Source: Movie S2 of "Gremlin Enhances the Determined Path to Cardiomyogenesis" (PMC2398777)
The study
The authors use P19CL6 (CL6) mouse embryonal carcinoma cells, a standard culture model in which 1% DMSO induces differentiation towards cardiomyocytes, to test what the secreted BMP antagonist Gremlin 1 (Grem1) does in this process.

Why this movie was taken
It shows a living culture treated with both recombinant Grem1 (125 ng/ml) and DMSO; a companion movie shows cells given DMSO alone. In the related experiment the cells were plated at 180,000 per well of a 6-well plate or in gelatin-coated 35 mm glass-base dishes, and the medium with inducers was changed every day for 14 days. The exact day of filming is not stated for the movie. It is a single panel of unlabelled cells in transmitted light, probably phase contrast as in the matching still figure. There is no fluorescent marker, so colours and dark areas do not report any molecule. There is no printed clock or scale bar; frame interval, playback speed and magnification are not given.

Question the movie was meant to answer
What, if any, movement is seen in the treated culture, where in the field, how extensive is it, and what is its pattern over time?

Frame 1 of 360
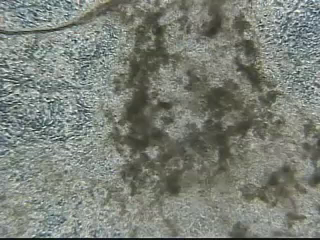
P19CL6 cells are mouse embryonal carcinoma cells that, under 1% DMSO, leave pluripotency, pass through a mesoderm-like stage and can become cardiomyocytes. In earlier work on this line, differentiated cells assemble sarcomeres and couple through gap junctions; spontaneous depolarisation then raises cytosolic calcium, and actin–myosin shortening pulls on neighbouring cells, so whole patches twitch together. BMP signalling helps direct cells into the cardiac lineage, but its effects depend on dose and timing. Grem1 binds BMP ligands outside the cell and keeps them from their receptors, so adding it with DMSO asks whether restraining BMP hinders or favours the formation of contracting muscle.

Here the cells have already grown into a confluent, finely textured sheet, with a broad region of dark, branching, partly joined clumps in the middle and smaller clumps nearby. With no label, the darkness probably reflects piled-up cells, and perhaps dead material, that scatter light; it does not identify cardiomyocytes. This dense, multilayered growth fits a culture well into the 14-day protocol, though the day is not given. One still frame cannot show contraction. The test is whether tissue shortens and relaxes repeatedly, whether clumps and the flatter sheet move together, and whether the rhythm is regular.

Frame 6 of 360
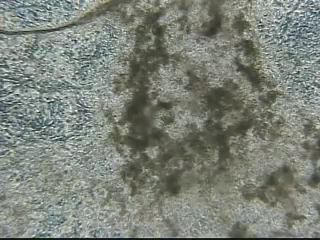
The tissue beside the small clumps is recoiling, as cardiac muscle would at the end of a twitch. Up to about frame 3 the small clumps and the flatter sheet between them and the central network lie displaced, mostly toward the edge of the field; by frame 6 they have slid back together. The shift is small, at most about 0.3% of the field width. The paler gaps inside the central network relax with them, while the sheet on the far side of the network does not move. Compression could alter fine texture, but it would not carry neighbouring clumps and sheet back in step.

In a heart cell, relaxation follows when calcium is pumped back into the sarcoplasmic reticulum and out of the cell, cross-bridges detach and stretched neighbours pull the tissue back to length. That is the probable cause here, though no marker reports calcium or muscle. One recoil does not make a rhythm, and a single passive tug from outside the field could look alike. A repeat of the same displacement would favour spontaneous beating.

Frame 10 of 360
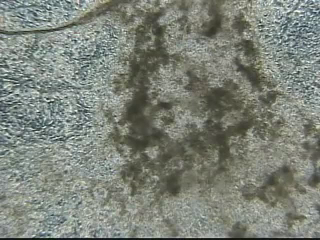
The side of the culture near the small clumps has finished relaxing and is now at rest. The clumps, the central network and the sheet between them hold their places through this interval, so the recoil just seen ended at a stable length with no residual contracture. The pause is what a heart-cell layer does between depolarisations, once calcium has been cleared.

The only new movement is on the far side of the network. A small patch of sheet along the thin dark strand shifts between about frames 7 and 10, and by frame 10 the flatter sheet next to it is just starting to follow. If this is muscle, one part of the culture is beginning to shorten while another rests, so the whole field does not twitch at once. Local activity that recruits its neighbours with a delay would fit excitation passing from cell to cell, but so far it could equally be an independent group. Nothing here yet bears on whether Grem1 helped or hindered differentiation.

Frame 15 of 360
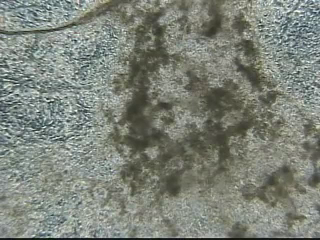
The flatter sheet on the far side of the central network now twitches. It shifts abruptly at about frames 11–13 and most of it has returned by frame 15, a quick out-and-back movement like brief shortening followed by recoil. The shift is slight, about 0.1% of the field width, and is strongest in several separate patches rather than uniform, so contracting cells are probably interspersed with passive ones or held unevenly by the dish.

The border of the central network is drawn toward the twitching sheet, and this pull persists at frame 15 in the network's near gaps and in the sheet along its lower end. The network is therefore mechanically joined to the sheet. The small clumps stay almost still, so this force does not reach them, or their tissue resists it. Since they had been displaced and were at rest before the far sheet moved, the two sides of the culture act at different times. Sheet and network could be excited in turn, or the network could simply be dragged.

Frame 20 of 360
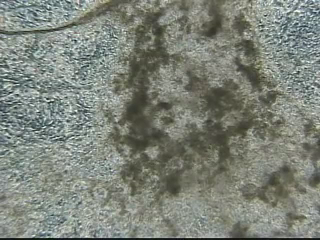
The movement passes into the central network and then toward the small clumps, while the far sheet rests. From about frame 17 the paler gaps between the dense clumps are newly displaced, first in the gaps and then more widely through the network. By frame 20 the small clumps and the sheet beside them are also shifting toward the edge of the field, repeating the displacement seen at the start.

The order within this cycle is far sheet, central network, small clumps. A pull spreading only through elastic tissue should arrive almost at once and fade with distance; here the small clumps move later and further than the far sheet did. That favours excitation spreading through coupled cardiomyocytes, with each region shortening when the depolarisation reaches it. Linked groups firing with fixed delays would look similar. The dense clumps hide the cells beneath, so I cannot tell whether the network contracts itself or rides on muscle around and under it. The movement shows contractile tissue is probably present, but one culture cannot say what Grem1 contributed.

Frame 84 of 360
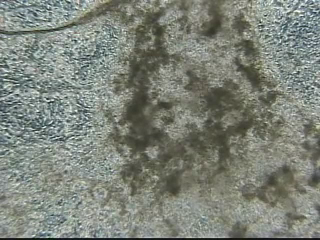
The culture beats rhythmically across most of the field, best read as spontaneous contraction of cardiomyocytes. The sheet and small clumps reach their greatest displacement near frames 22, 42, 62 and 81, and the far sheet near 32, 51 and 71, so each region repeats every 19–20 frames. The gaps in the central network peak between the two, near 38, 58 and 78. Every cycle runs in the same order, far sheet, network, small clumps, and every region recoils to the same resting place.

Steady timing with a steady order points to one source of rhythm that the regions share, with delays between them, rather than separate groups each at its own rate. Slow conduction through patchy or weakly coupled muscle is a likely reason for the delays. Frame 84 catches the small clumps just after a beat, nearly relaxed, which is why the architecture looks unchanged. Because each shortening is undone, the cells must remain anchored to one another and to the dish. Grem1's effect cannot be judged without the DMSO-only culture.

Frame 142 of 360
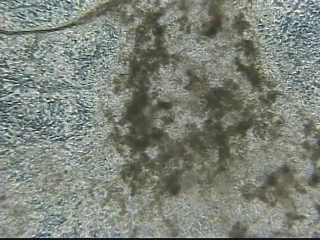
The culture keeps beating at the same pace: the far sheet twitches near frames 90, 109 and 129 and the small clumps with their sheet near 100, 120 and 139, again 19–20 frames apart. The lead of one side over the other is almost unchanged from beat to beat, so the regions stay locked to a common rhythm.

The central network shows how the regions pull on each other. Its gaps are first drawn one way as the far sheet shortens, held there, and then carried back past rest toward the small clumps as that side contracts. The tissue is thus mechanically continuous across the network, and part of the network's movement is probably passive. In cardiomyocyte layers on rigid plastic or glass, neighbouring cells likewise shorten and stretch one another within a beat, giving multiphasic movement (PMC9299844). By frame 142 the small clumps have almost finished recoiling from the last beat. No deformation accumulates, so relaxation is complete each time.

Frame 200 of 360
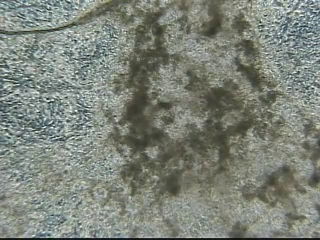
Three more beats cross the culture with no change of pace or order. The far sheet twitches near frames 148, 168 and 186, and the small clumps and their sheet follow near 158, 178 and 197, each interval 18–20 frames. The far sheet's movement is brief, about three frames at half height, while that of the sheet and small clumps lasts about five. The longer course may mean slower relaxation, or excitation reaching different cells there in succession.

Frames 142 and 200 look alike because three beats fit between them and both fall about two frames after the displacement at the edge of the field. Each cycle is therefore fully reversible, as expected if calcium is cleared and the stretched neighbours recoil. A compression refresh near frame 151 alters texture everywhere at once and does not share this rhythm, so it cannot account for the beats. The pacing cells are not identified, and nothing in this culture alone isolates Grem1's part.

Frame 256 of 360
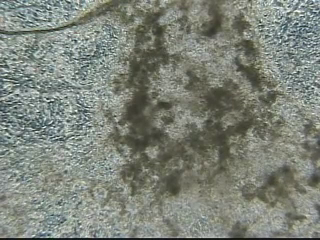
The beat continues unchanged: the far sheet twitches near frames 205, 224 and 243, and the small clumps and the sheet beside them near 216, 234 and 254. No region drops out and none is newly recruited, so conduction between the two sides has not failed on any cycle.

The darker patch at the edge of the field, beyond the dark wedge, broadens because the last beat has just moved it. It spreads at about frames 254–255 and has mostly drawn back by frame 256, so this is contraction and recoil rather than remodelling. The patch moves about a frame after the small clumps, which extends the same order outward toward the field edge, and the active tissue probably continues beyond the field. Dark material here is likely carried by muscle beneath or beside it; its darkness does not make it the contracting cell. The lack of contracture or detachment shows that the layer withstands the repeated load.

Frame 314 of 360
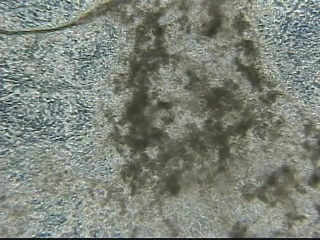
The culture is still beating steadily. The far sheet twitches near frames 262, 282 and 301, though a compression refresh falls on the last, and the small clumps and their sheet near 273, 292 and 311–312. Frame 314 catches that side relaxing, with the darker patch at the field edge almost back after its displacement near 312.

The fine streaks along the flank of the small clumps belong to this cycle: the sheet is pulled with the clumps and released with them. The clumps move as much as the sheet or more, so they ride on the contracting layer rather than pin it down. Successive intervals stay within 19–20 frames, with no skipped or extra beat, which suggests a stable pacemaker or a stable conduction path. If playback is near ordinary video rate, this is roughly one beat per second, close to the 66–73 per minute measured in P19CL6-derived beating cells (PMC7096375). The true rate is unknown without a frame interval.

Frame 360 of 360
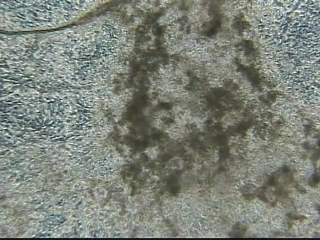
The culture ends the movie still beating, and the last frame catches it in mid-cycle rather than at rest. The small clumps and their sheet contract near frames 331 and 350 and recoil, the far sheet twitches near 320 and 340, and at frame 360 the far sheet is shifting again while the small clumps are still. The order, far sheet then network then small clumps, holds in the last complete cycles.

Across the movie each region has beaten about 18–19 times at a nearly constant interval, and most of the field has taken part, with a few still areas in the far sheet and in one corner beyond the network. This is spontaneous, phase-delayed beating, not one synchronous twitch. It shows that P19CL6 cells treated with DMSO and Grem1 can form contracting, mechanically continuous tissue with shared timing, so Grem1 did not prevent it in this dish. Whether it helped requires DMSO-only cultures filmed at the same day and scale, replicate fields, and sarcomere and calcium markers.

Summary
P19CL6 cells given DMSO and Grem1 have formed tissue that beats spontaneously across most of this field, probably cardiomyocyte muscle: depolarisation raises calcium, actin–myosin shortens, and the tissue recoils as calcium is cleared. The movie shows the movement, not the calcium or the muscle proteins. Each region beats 18–19 times, every 18–21 frames (mean about 19.3), with no clear slowing or missed beat.

The beat is not simultaneous. The flatter sheet on the far side of the central network twitches first (for example near frame 32), then the network's gaps (38), then the sheet and small clumps (42) and the field edge (43). The same order recurs in every complete cycle. Displacements are tiny, about 0.1% of the field width in the far sheet and 0.2–0.3% at the small clumps, and are fully reversed. Compression refreshes occur only near frames 151 and 301 and cannot produce this rhythm or its delays. No contracture or detachment builds up.

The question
The movie answers it well for movement. Rhythmic out-and-back contraction is present in roughly four fifths of the field, including the far sheet, the central network and the small clumps. It is strongest around the small clumps and weakest in parts of the far sheet and one corner beyond the network. The pattern is regular and travels with a delay of about half a cycle across the field. Frames such as 84, 142, 200, 256 and 314 look alike because they fall at the same point, just after a beat near the small clumps.

In the companion DMSO-only movie, the same measure finds rhythm in only about a tenth of the field; the clearest patch beats every 43 frames or so. This fits more extensive beating with Grem1, but it compares one field each, with unknown day, magnification and frame rate, so it does not establish the effect. The rate per minute is also unknown, although ordinary video playback would give roughly one beat per second, near published values for P19CL6-derived cells (66–73 per minute, PMC7096375).

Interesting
First, the delay between regions suggests excitation conducted slowly through patchy, weakly coupled muscle. I am confident of the order and fairly sure the regions share one rhythm. A small patch by the dark strand moves a few frames after the field edge and before the far sheet, so a wave circling through tissue outside the field is also possible, as spontaneous re-entry is in cardiomyocyte layers on glass (PMC4452796). Wide-field calcium or voltage imaging, with a gap-junction blocker, would separate a pacemaker from re-entry.

Second, the network is pulled toward the far sheet and then toward the small clumps within one beat. It is mechanically continuous with both, but whether it contracts itself is unclear. Multiphasic movement from neighbours stretching one another is known on rigid surfaces (PMC9299844). Calcium imaging with sarcomeric actinin staining of the same field would test it.

Third, a BMP antagonist that permits, and perhaps widens, beating would fit other work: in mouse embryonic stem cells, Noggin or dorsomorphin raised the yield of beating cells when given in an early window (PMC2483414). Whether Grem1 acts this way here is a guess. Timed Grem1 addition with BMP rescue, and beating area scored over replicate fields, would test it.

